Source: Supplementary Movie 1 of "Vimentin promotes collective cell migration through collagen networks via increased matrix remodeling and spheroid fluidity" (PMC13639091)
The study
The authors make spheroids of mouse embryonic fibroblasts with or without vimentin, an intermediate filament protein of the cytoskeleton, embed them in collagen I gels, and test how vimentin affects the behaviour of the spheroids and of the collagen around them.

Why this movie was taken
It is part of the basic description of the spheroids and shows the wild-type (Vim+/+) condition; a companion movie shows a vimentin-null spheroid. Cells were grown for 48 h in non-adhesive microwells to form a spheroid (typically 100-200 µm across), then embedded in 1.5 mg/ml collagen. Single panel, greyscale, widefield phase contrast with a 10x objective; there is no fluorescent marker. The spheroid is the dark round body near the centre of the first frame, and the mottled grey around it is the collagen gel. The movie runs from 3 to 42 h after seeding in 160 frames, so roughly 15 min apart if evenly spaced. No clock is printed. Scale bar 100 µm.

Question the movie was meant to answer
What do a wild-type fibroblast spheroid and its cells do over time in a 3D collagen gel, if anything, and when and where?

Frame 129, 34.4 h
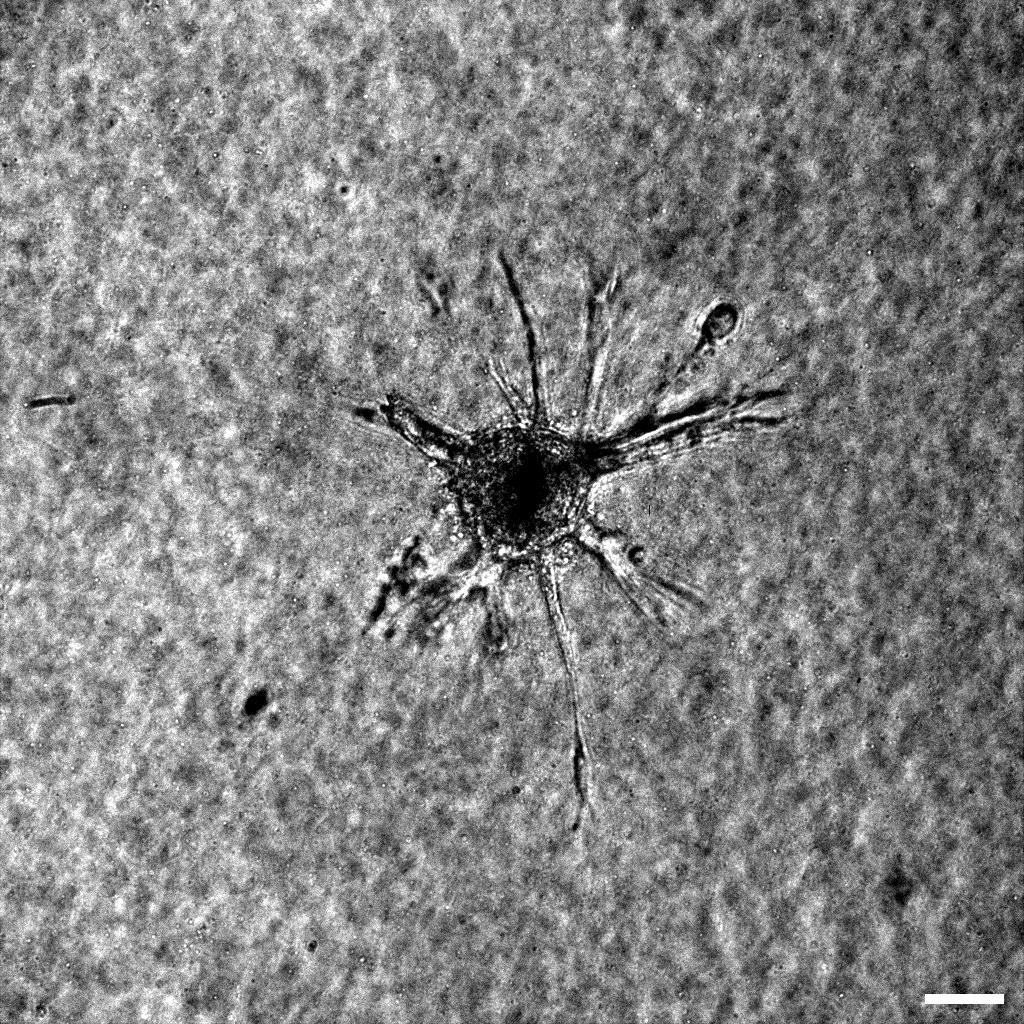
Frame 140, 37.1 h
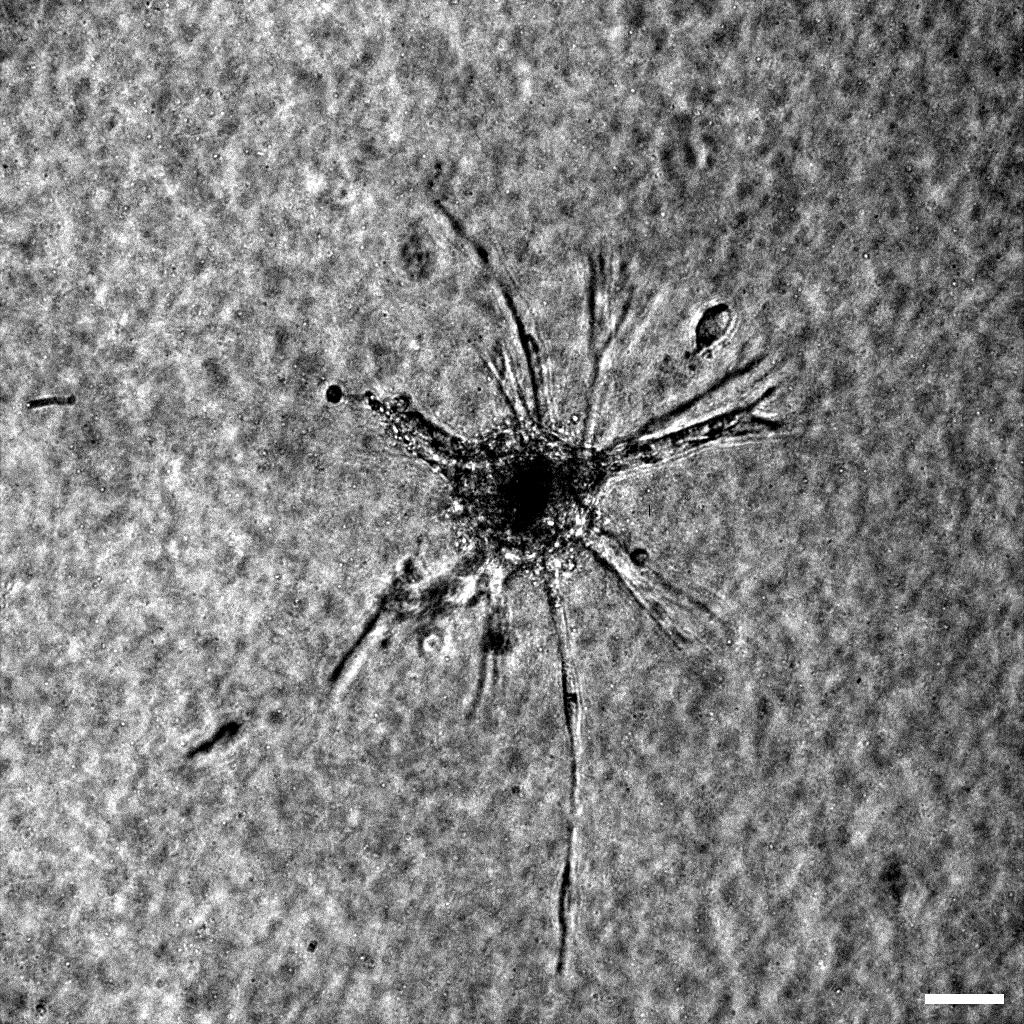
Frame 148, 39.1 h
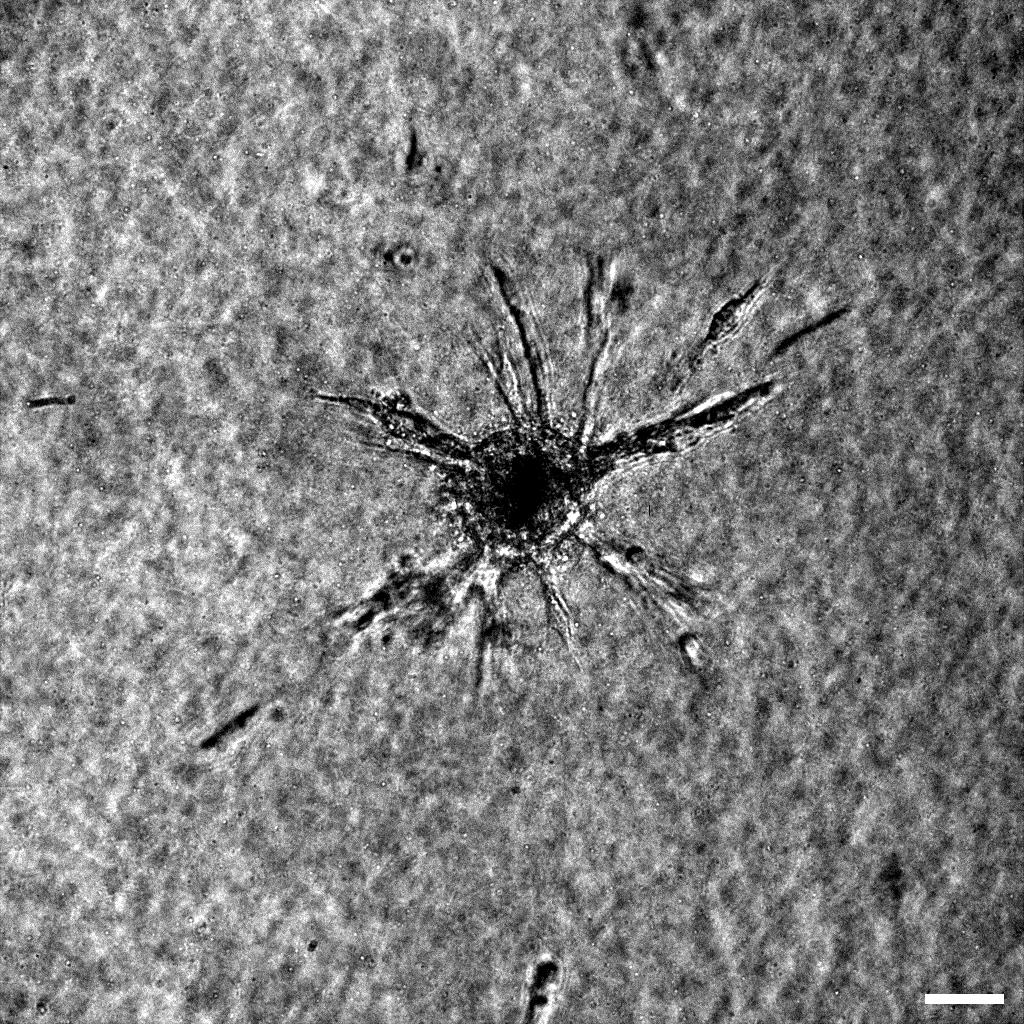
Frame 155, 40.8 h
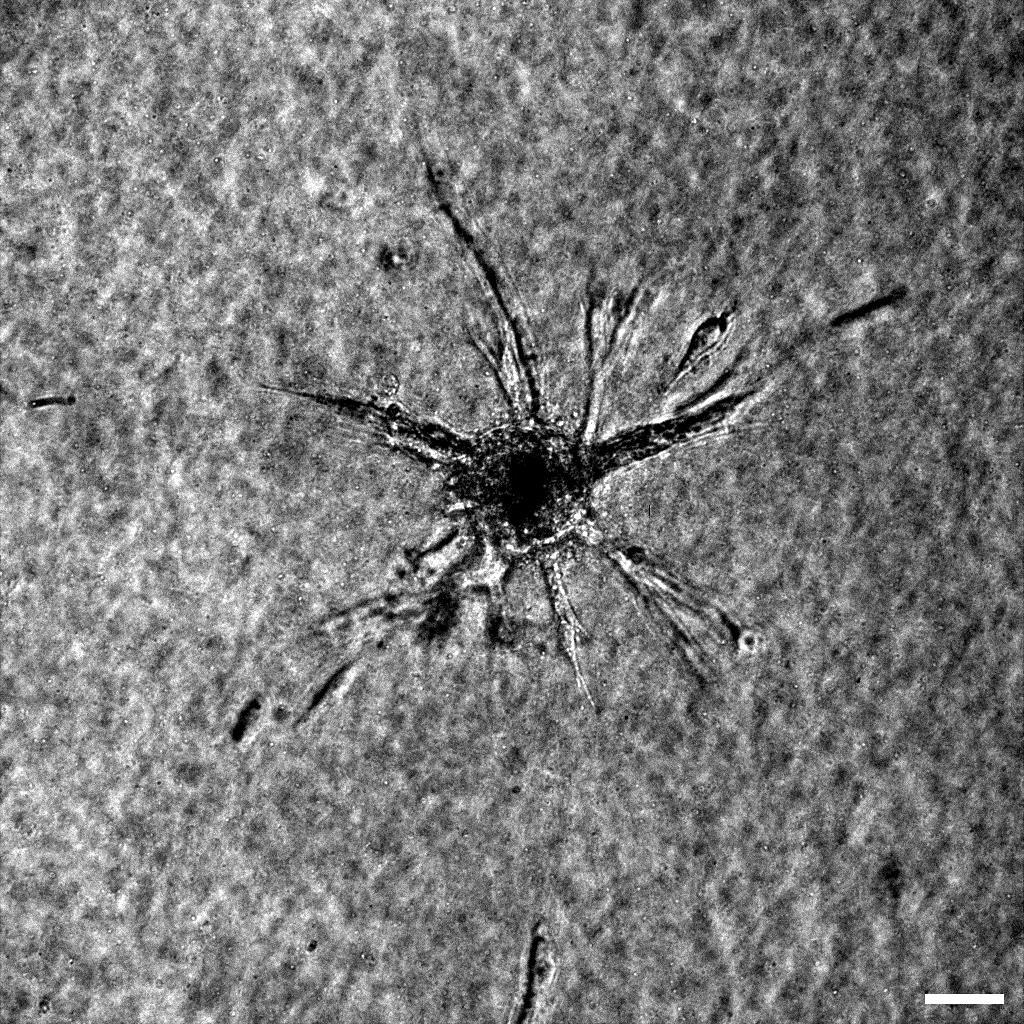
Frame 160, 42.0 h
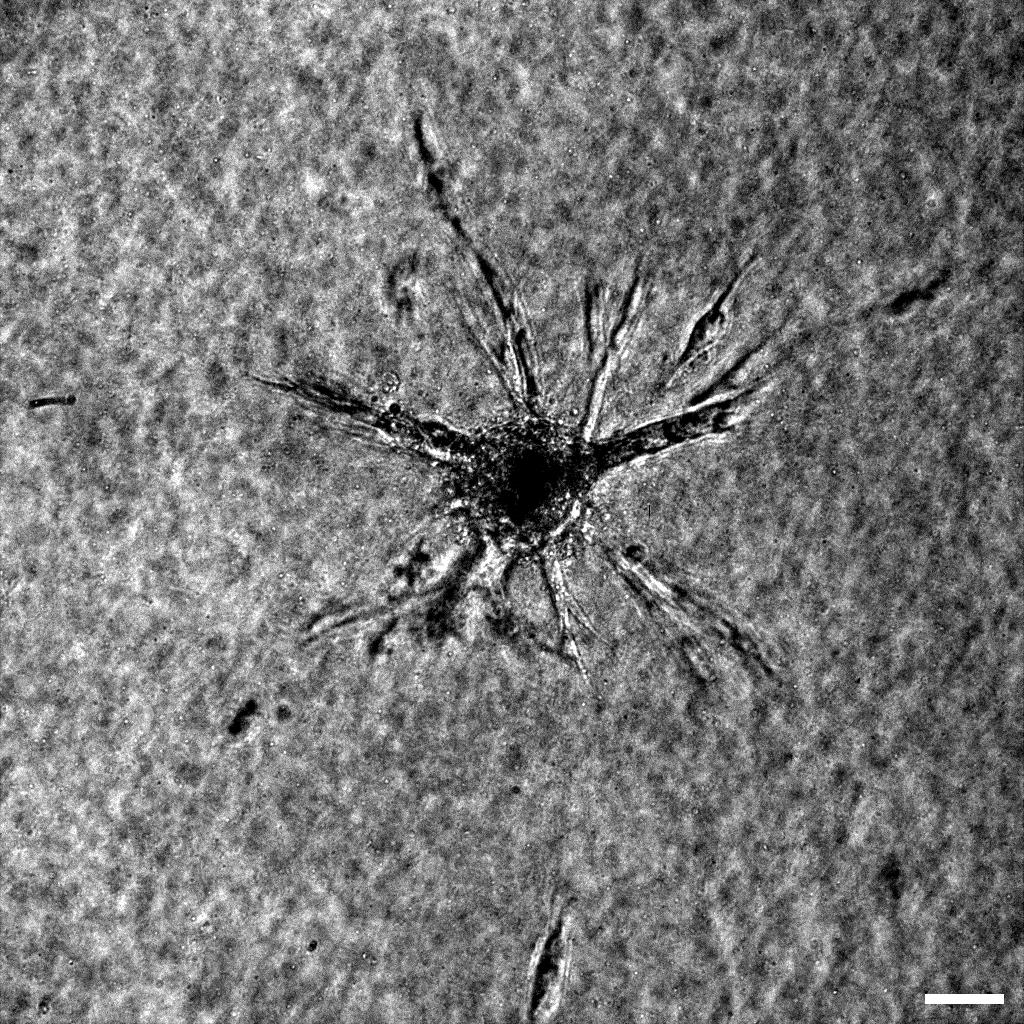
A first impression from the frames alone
A second fast invader travels above or below the focal plane and is missed by the notes. Seen in the sheets: a blurred, two-part dark body lies beyond the strand tips at 36.4 h, then appears progressively farther out at 37.1, 38.6, 39.1 and 39.5 h and is gone by 40.8 h. By eye it covers roughly 200 µm in about 3 h, similar to the roughly 70 µm/h of the tethered invader, and ends nearly 600 µm from the core. Inference: this is a migrating cell, or a pair, out of plane, so rapid escape is not confined to one route and the maximum invasion distance is underestimated. A faint smear in that area at 34.2 h may be an earlier stage.

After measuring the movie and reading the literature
A blurred cell speeds away from the cluster
In one movie a blurred body, very probably a single out-of-focus cell, appears to come off the tip of a cell strand, lingers about two hours, then moves about 250 micrometres in under four hours and leaves the picture.

Three things this needs could not be had: depth, a nuclear label, and a second wild-type movie. The main figures could not be opened. All that follows is one body in one spheroid.

Wild-type fibroblast spheroids in soft collagen send out strands, and single cells come off them. The first reader noticed a blurred body leaving through the upper edge and proposed a second fast invader, out of the focal plane.

The body is real. It can be followed from about 36 to 40 h, with a signal several times that of empty gel, while the gel drifts only a few pixels. A line fit gives 66.5 µm/h; a second tracker gives 257 µm in 3.7 h. It is about 600 µm from the core near the edge. It has little fine detail but clear coarse contrast, as expected of a defocused object. A cruder energy measure separates it poorly late on.

Its history starts earlier than reported. The upper strand tip is already blurred by about 24 h. At about 33.5 h a dark blob parts from it, creeps at 18 µm/h for nearly two hours, then runs. It changes form, steps back once and goes on. A single fibroblast migrating off the focal plane is the best reading (inference, about 85%); the link to the strand is low contrast. A cell on a gel boundary is not excluded, and the cause of the run is untested.

Of three escapers tracked, two were fast: this body, and the in-focus tethered invader at 63 µm/h over frames 128-141 (39 over its whole track). The third moved at 31 µm/h, and a fourth, untracked, stayed nearly in place. So fast escape took two routes here, but it is not the rule. The claim that maximum distance is underestimated fails: the lower in-focus cell also reaches the field edge, at least as far in projection.

In the vimentin-null movie nothing comparable moves more than about 250 µm from the centre in frames 101-160, where a planted copy is detected. Small detached bodies do lie near its rim, and the paper says a few null cells detach. With one spheroid per genotype, no genotype claim follows. The bead movies cannot test it.

The paper already states that individual wild-type cells detach, and its area measure leaves them out (Fig. S3D). Pause-then-fast fibroblast movement is known (PMC6414652), although no recoil is shown here. The rate is high beside a mean of about 6 µm/h for lung fibroblasts in dense collagen (PMC10006167), but this is one selected run. What is new is only the speed and path of one blurred cell: a sound observation of an ordinary kind.

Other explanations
(1) Floating debris: about 3%. The gel barely moves, and the body changes form, reverses and traces back to a strand. (2) Several unrelated bodies: about 4%. The per-frame trace has no gap, but f126-134 is low contrast and f142-143 irregular. (3) A cell not from this spheroid, or crawling on the dish floor or gel surface: about 8%. Not excluded without z; continuity with the strand argues against another origin. (4) Two cells or a dividing pair: about 10%, as a variant of the cell reading; no lasting separation is seen. (5) Matrix stretch-and-recoil ('slingshot') as cause of the run, about 15%: pause then run fits, but the run lasts over 3.5 h at a near-steady rate rather than as one jump; untested.

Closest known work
Nearest opened: PMC13639091 (source, passages read): reports detached wild-type cells; same phenomenon, without speed or depth. PMC6414652 (passages read): NIH3T3 fibroblasts stay stagnant, then move rapidly with matrix recoil, also in 1.0 mg/ml collagen; same pause-then-fast pattern, but single cells in labelled matrix with recoil shown. PMC10006167 (passages read): lung fibroblasts in dense 3D collagen average about 0.10 µm/min (6 µm/h) in the faster group; the run here is about ten times faster, but is one selected run of one mouse cell in another gel against a mean. PMC11078555 (passages read): single-cell escape from cancer spheroids on collagen. PMC6627020 (abstract only): speed peaks of HT1080 cells in 3D confinement. Left as new: only the speed and path of one blurred cell.

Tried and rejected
An energy tracker run backwards from f140 slipped onto the in-focus strand at f128-134; that stretch was re-tracked with the strand masked. The first comparison script returned nothing and was rerun. The automatic track of the tethered cell jumps at f124-127; its fast figure uses f128-141 only (63 µm/h), while the full f118-143 fit is 39 µm/h. The pear-shaped detached cell at the upper right and the lower-left detached cell were seen but not tracked; the pear-shaped one stays in nearly the same place over f136-160, which counts against fast escape as a general mode. 'Maximum invasion distance is underestimated' was rejected: the in-focus lower invader reaches the bottom edge, about 670 µm from the core by arithmetic, at least as far in projection as this body.

